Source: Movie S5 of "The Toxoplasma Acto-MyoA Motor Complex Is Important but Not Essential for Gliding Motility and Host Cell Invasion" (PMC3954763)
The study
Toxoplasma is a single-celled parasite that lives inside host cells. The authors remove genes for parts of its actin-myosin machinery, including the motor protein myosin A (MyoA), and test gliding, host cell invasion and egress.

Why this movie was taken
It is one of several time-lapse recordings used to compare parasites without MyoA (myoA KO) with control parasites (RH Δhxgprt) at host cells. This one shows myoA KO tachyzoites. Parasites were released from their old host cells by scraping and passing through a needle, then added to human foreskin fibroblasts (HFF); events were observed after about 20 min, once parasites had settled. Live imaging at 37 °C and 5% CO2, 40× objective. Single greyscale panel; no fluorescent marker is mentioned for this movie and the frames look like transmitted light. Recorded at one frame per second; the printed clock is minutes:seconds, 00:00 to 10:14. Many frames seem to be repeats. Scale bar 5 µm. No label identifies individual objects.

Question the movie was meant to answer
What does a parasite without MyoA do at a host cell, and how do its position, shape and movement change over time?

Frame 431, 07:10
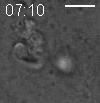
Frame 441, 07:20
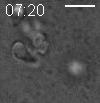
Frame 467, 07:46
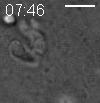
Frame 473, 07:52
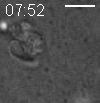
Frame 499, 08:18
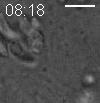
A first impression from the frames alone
Entry appears to run in two modes: a front that advances, stalls at about half length, then a rear that changes contrast without being pulled in. Until about 07:10 the dark front lengthens as the pale rear shortens. The front then stays near 2.5 µm for most of a minute. From about 07:36 the whole rear dims and turns grainy, while the body stays about 4.5 µm long. If the boundary were a junction being crossed, it should travel along the body, but the rear changes as a unit. Inference: the front half may enter under parasite traction and the rear half be covered by host membrane, a hybrid of active penetration and engulfment. In other work, host membrane folds wrap parasites lacking MyoA (PMC5101828). The whole cell sinking below focus, or slipping under a thin host edge, could look similar.

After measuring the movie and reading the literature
Stuck parasite drifts back, then enters and darkens
In one movie, a Toxoplasma parasite lacking its main motor gets stuck half-way into a host cell, drifts about 2 µm backward, and then its exposed rear darkens from the middle first and the last third almost all at once as the parasite starts to move forward again.

No marker shows the host membrane or the junction here, so the mechanism is untested; and this is one slow event (1 of 1), with 0 of 2 fast movies showing the same stall.

The myoA KO parasite first stands nearly end-on, then tilts down with a dark front and a pale rear. In both fast penetration movies darkening accompanies entry, so dark plausibly means covered by the host cell.

The first reader is right that the front stalls at about half length and that the rear then turns dark with the body about 5 µm long. The claim that the whole rear changes as a unit is too wide. After allowing each place its own starting and final brightness, the change comes at frame 473 at 1.8 µm from the rear pole and at frame 501 at 1.0 µm, a 28 s delay (18-48) that a simulated all-at-once change rarely gives. The last 1 µm is different: 501 to 507, a 6 s delay that cannot be told from zero. Here the reader may be right. My earlier ordering of the whole rear by fixed thresholds was partly produced by unequal starting brightness.

The claim that the rear is not pulled in also fails in part. Against distant host granules the tip drifts about 2.2 µm backward, frames 265-485, then as far forward by frame 555. It is nearly still while the middle darkens, and starts forward at about frame 501-503, as the last third darkens. A host granule near the tip follows partly. So the middle fits an edge passing over a still body, while the last third also fits ordinary entry. Loose parasites come close to the rear from frame 475 and touch it from about 515, which weakens the late part. Host granules show no global focus jump, but local tilt or sinking is not excluded.

My best reading, at about 45%, is a stalled entry in which host membrane or a capped junction moves rearward, followed by renewed forward displacement. Its parts are in print: stop-and-go entry in the source paper, which shows this movie in Figure 2H; stalls about when the nucleus meets the junction (PMC6893294); backward capping when progress stops (PMC4316648); and, nearest, host ruffles that wrap MyoA-less parasites and push them backward and then in (PMC5101828). Only the timing within this one event is left as new. A live RON and host-membrane marker would decide it.

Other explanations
1) Ordinary stop-and-go passage through the junction, with a mid-body stall as at nuclear passage (PMC6893294). For: half-length stall; forward movement resumes at f501-503 with the last-third darkening. Against: the middle darkens at f473-501 with the tip nearly still. About 30%. 2) Tilting, sinking below focus or slipping under a thin host edge. For: early lengthening from an end-on view, abrupt rim fading, near-simultaneous last third, slow weakening of granule D. Against: no global focus jump, graded middle. A local tilt cannot be excluded. About 20%. 3) Halo or push from loose parasites: could affect f475-481 slightly and f503 onward; does not explain the long stall or backward shift. About 5% as the whole explanation. The first reader's hybrid (traction for the front, wrapping for the rear) survives only as an untested version of the best explanation; the front's traction was not measured, and the tip moved backward while the dark front lengthened.

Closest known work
Nearest: PMC5101828 (opened, passages): MyoA-null parasites enter by host membrane ruffles folding over the rear; they are pushed back a few µm, then displaced forward through the junction. Same: mutant, slow entry, backward then forward shift. Differs: membrane and actin markers there, none here. PMC6893294 (opened, passages): act1, mlc1 and myoA mutants stall up to 8 min about when the nucleus meets the junction, then continue. Same: mid-body stall; differs: nucleus and junction context there, not visible here. PMC4316648 (opened, passages): when forward movement is interrupted, junction and host membrane are capped to the rear pole, also in HFF. Same: edge moving back over a stalled body; differs: RON2 marker, not MyoA mutants in the passages read. PMC5242020 (opened, passages): slow entry of act1 and mlc1 mutants, timing. Left as new: only the timing within this one event.

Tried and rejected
The first kymograph used jittery hand-placed midlines. Fixed-threshold ordering (467/483/499/507/508; order held in 94, 93, 90 and 70% of perturbations at four thresholds) was downgraded because unequal starting brightness can create order; the own-range test with an all-at-once null keeps the middle part and drops the claim for the last third. A speed of 0.04 µm/s over the whole rear was therefore withdrawn; about 0.03 µm/s (0.8 µm in 28 s) applies to the middle only. My earlier statement that loose parasites came only after most of the fading was wrong for the rear pole, which had done less than half of its fading by f505. The pole bin of the S3 control failed. Phase correlation failed on a library argument, replaced by template tracking. The simple tracker lost granule A at f403-485, not used. The dark-front mask jumped to debris at f389, ignored.

